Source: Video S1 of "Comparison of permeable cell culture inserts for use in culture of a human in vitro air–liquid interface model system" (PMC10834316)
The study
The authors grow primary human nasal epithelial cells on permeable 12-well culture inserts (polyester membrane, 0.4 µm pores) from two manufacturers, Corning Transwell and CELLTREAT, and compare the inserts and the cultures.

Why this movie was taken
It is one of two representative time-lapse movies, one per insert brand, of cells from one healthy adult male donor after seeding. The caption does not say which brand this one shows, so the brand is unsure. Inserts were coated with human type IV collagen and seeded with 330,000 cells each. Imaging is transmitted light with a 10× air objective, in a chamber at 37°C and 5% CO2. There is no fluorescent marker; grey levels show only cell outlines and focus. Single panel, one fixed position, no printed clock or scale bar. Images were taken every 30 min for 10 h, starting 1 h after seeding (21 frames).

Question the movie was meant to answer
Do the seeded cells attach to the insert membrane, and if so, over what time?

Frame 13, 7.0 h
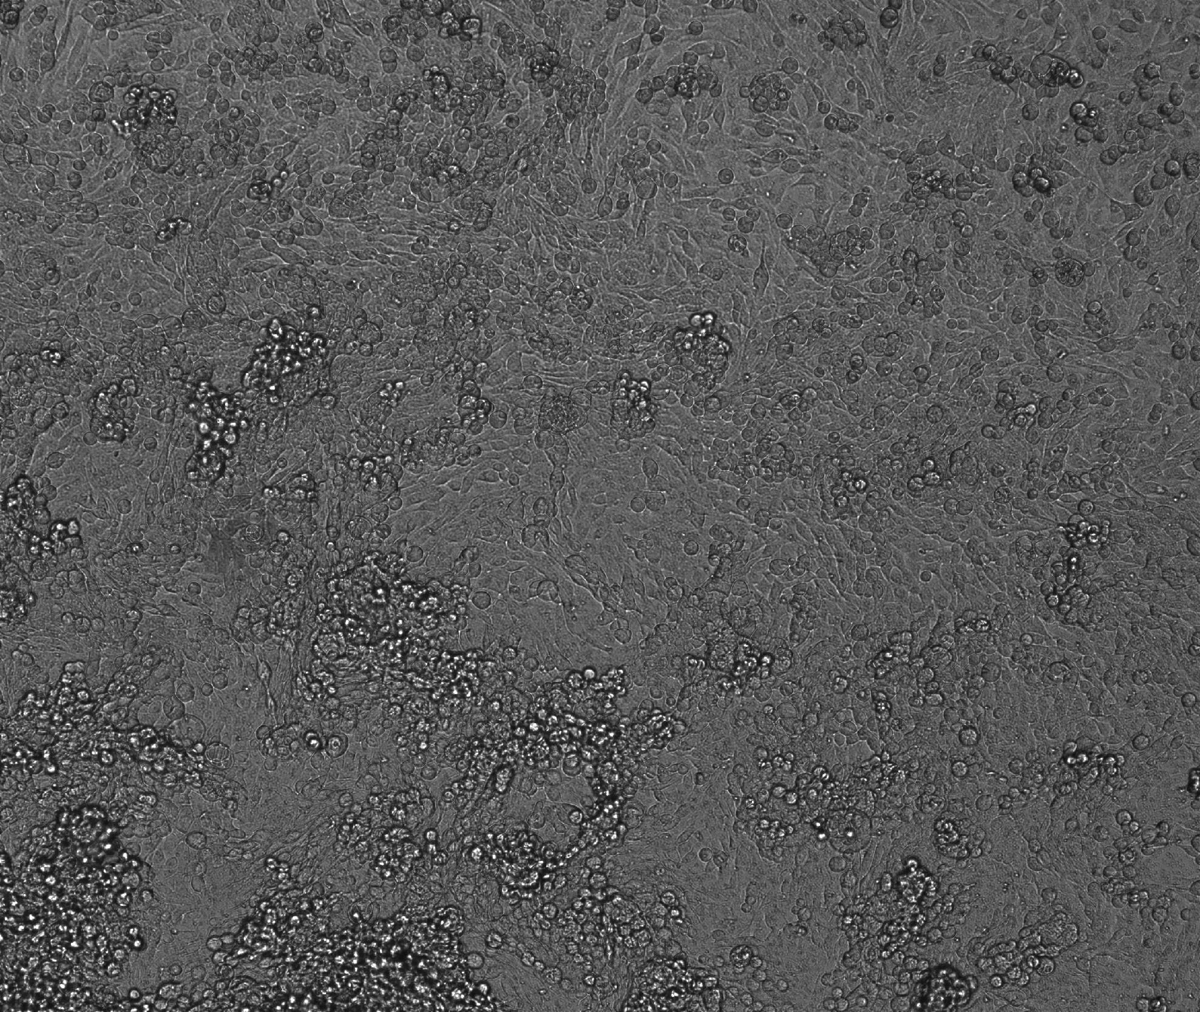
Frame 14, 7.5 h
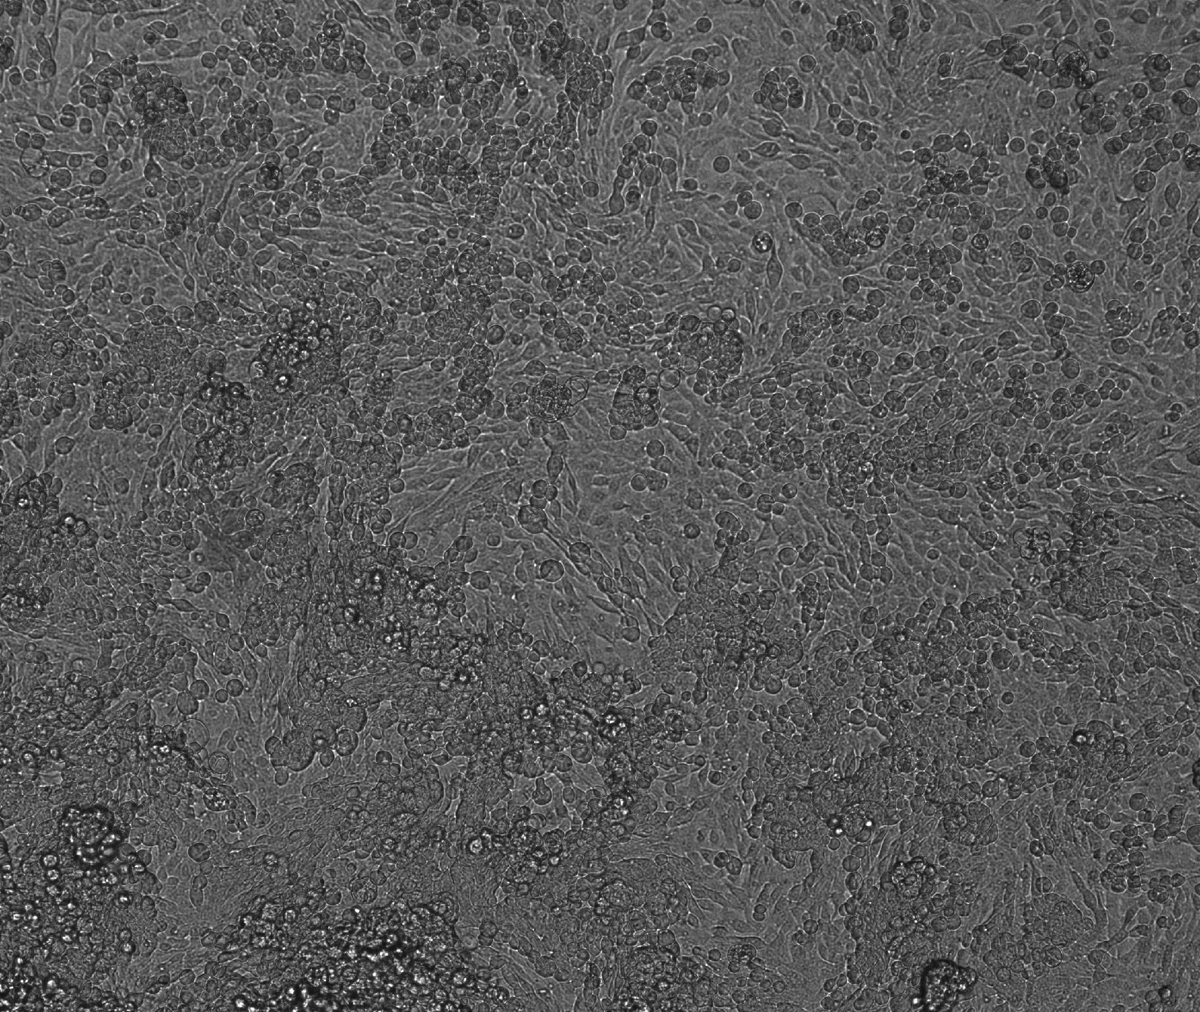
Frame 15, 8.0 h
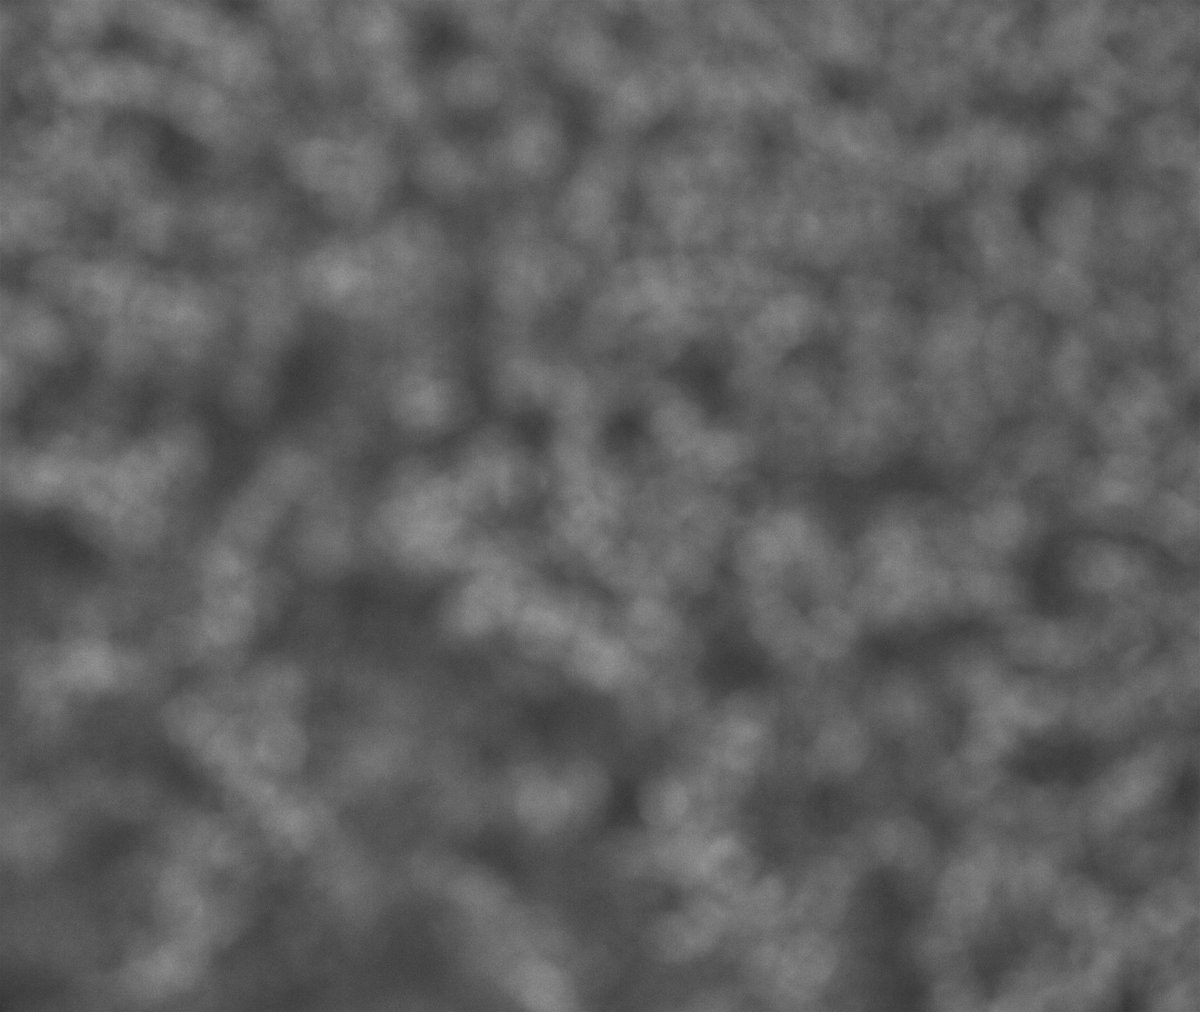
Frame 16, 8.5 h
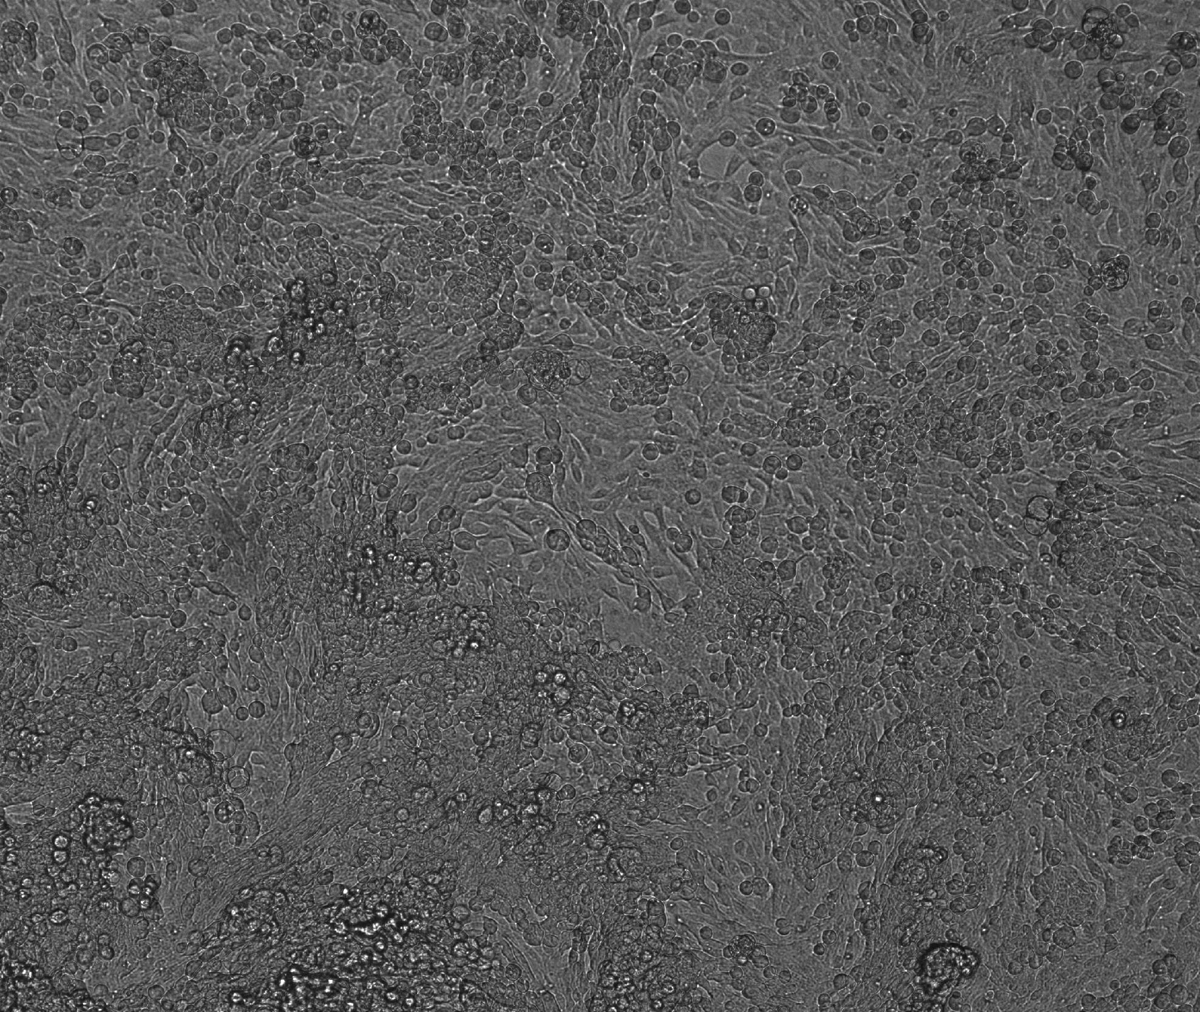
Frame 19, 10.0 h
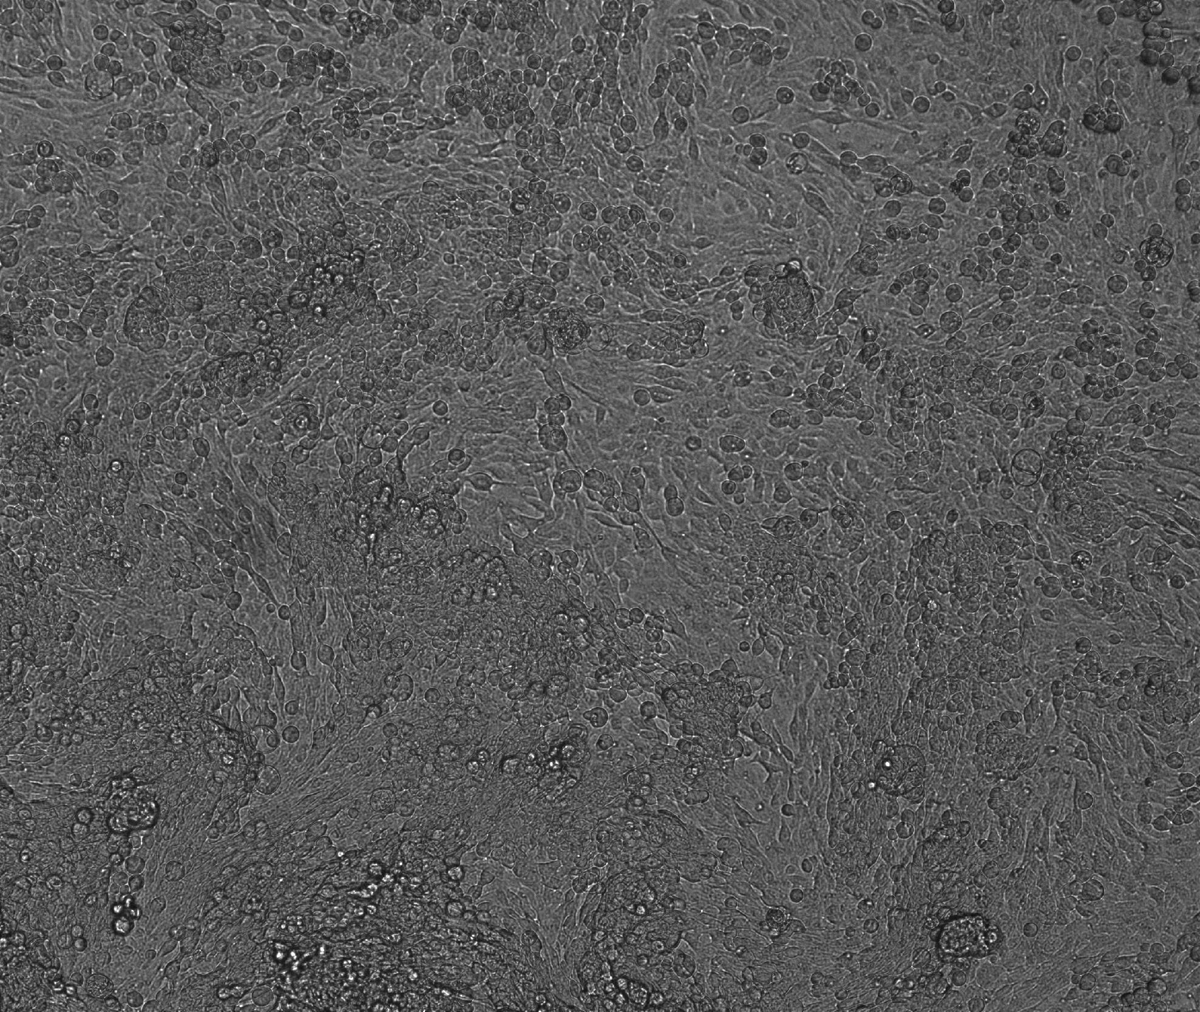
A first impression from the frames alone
A dark, streaky fan of elongated cells stays almost in place while the sheet around it flows past or into it. Seen: from about 6.0-6.5 h a darker patch with fine parallel streaks appears among the flat cells. It becomes more distinct to 11 h, and spindle-shaped cells converge on it or fan out from it. By eye on the contact sheets, its centre moves far less between 7.5 and 11 h than the clumps a few cell diameters away, and the stream of spindle cells on its densest side moves toward it. The notes describe a deformable sheet moving together, so a nearly stationary island inside it is unexplained. Inference: it could be a group of strongly anchored or contractile cells pinning the sheet, a convergence point (orientation defect) where moving cells crowd and overlap, a nest of fibroblast-like cells, or a wrinkle in the collagen coating gathered by cell traction. A mark on the membrane would also be stationary, but I cannot make out the patch before about 6 h; heaps or focus may have hidden one.

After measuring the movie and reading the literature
A dark spot stays put while cells cross
In one movie of newly seeded human nasal cells, a single dark spot emerges at about 6 to 7.5 hours and keeps its place on the insert while the visible cells in it stream through, a little slower than elsewhere, so the spot is not an island of stationary visible cells, and its cause is unknown.

Newly seeded nasal cells settle and lengthen, and by 8.5 h most of the field streams up and right at about 17 px, roughly 23 µm, per half hour. The first reader saw a dark streaky fan that seemed not to move with it. This is one patch in one movie; it was not seen in the only other movie (0 of 1). No depth stack or stain exists, so its cause cannot be tested.

The dark patch itself is real. It is some 70-80 µm wide, about 10% darker than its surroundings, and dark in 9 of 9 usable frames from 6.5 h on. From 8.5 to 11 h it is the darkest of eight persistent places and shows no net travel, while most of the others drift by tens of pixels. Frames register to within half a pixel.

The visible cells in it do not stand still. Of 196 reliable feature displacements inside the patch, 194 exceed 8 px per half hour and 2 are still; of 33 longer tracks touching it, 29 move at 8.9 px per frame or more and 4 creep at 4-6. These are image features, not counted cells. The streak direction also turns by about 25-30 degrees while the spot stays. So the shading is fixed and the streaks are mostly passing cells.

Some results speak for the reader. The patch is slower than all 29 control discs, 13.6 against a median of 17.0 px per frame, and shear there is in the 98th percentile. Something may drag on the sheet. The tracker recovered fixed specks in only 1-3 of 5 steps, so a faint still layer beneath could be missed.

The spot emerges between 6 and 7.5 h. Adding its late darkness to the early mean at 187 other sites never gave as little darkness as was seen in frames 1-11, and did so once for frames 7-11. A mark merely uncovered is therefore unlikely, but heaps may alter the light.

I lean to a non-cellular feature on or under the membrane (about 45%, inference), then a slow basal layer (35%) or a flow-made thickening (20%). Late convergence and a core orientation defect were not found; crowding at 6-7.5 h is untested.

The paper uses the movie only to judge attachment; the spot is faintly visible, unmarked, in Fig. 2. The nearest work, stationary defects that start two-layer sliding in myoblast and RPE1 sheets, shows a defect and crowding that were not found here. Interest is modest.

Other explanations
1. Visible, anchored cells that stand still: not supported; 2 of 196 displacements are still, and a zero-shift texture correlation of 0.05-0.19 does not exceed the field (95th percentile 0.18-0.22). Drag on the sheet remains possible: speed is below 29 of 29 control discs.
2. Permanent mark uncovered as heaps thin: disfavoured (0 of 187 and 1 of 187), not excluded if heaps change the light there.
3. Dust on camera or optics: disfavoured; absent there in S2 and on average in early frames.
4. Crowding at a convergence point: not supported late (divergence +0.011 per frame, 57th percentile); untested at 6-7.5 h, when few flow windows were reliable.
5. Orientation defect: winding is 0 at 40 px in all late windows; nearby half-integer values are noisy, and +/-0.5 appears at some radii.
6. Slow basal layer: open; needs a z-stack.
7. Fibroblast nest: untestable without markers.

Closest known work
PMC10019763 (opened, passages): nearest. Stationary +1/2 orientation defects in myoblast and RPE1 sheets gather cells and start a second layer, the layers sliding over each other. Same: a fixed site in a moving sheet of elongated cells, with possible overlap. Different: other cell types, after confluence, defect and crowding demonstrated; here neither was found at the core. Left as new: only a single unexplained fixed dark patch in an early nasal culture.
PMC10372565 (abstract only): fibroblasts on ridged substrates that impose defects. Different: engineered ridges.
PMC7075903 (abstract only): swirl-like correlated motion in epithelial monolayers. Different: no fixed patch described in the abstract.
PMC10151827 (abstract only): elongation and stress fibres in migrating human bronchial layers. Different: differentiated layers, no fixed patch in the abstract.

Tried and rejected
Smoothed-minimum tracking before frame 14 locked onto a nearby clump; replaced by fixed-site depth. A first full-field script returned nothing and was rerun. No shadow could be told from blur in defocused frames 6 and 15. Best-shift matching of the whole patch texture was too weak to use (0.20-0.34). The 'round SE' track jumped and was discarded. The speck positive control worked for zero-shift correlation (mostly 0.3-0.7, one lag negative) but only partly for free template matching (still in 1-3 of 5 steps). The orientation-defect map was noisy and used only for core winding.

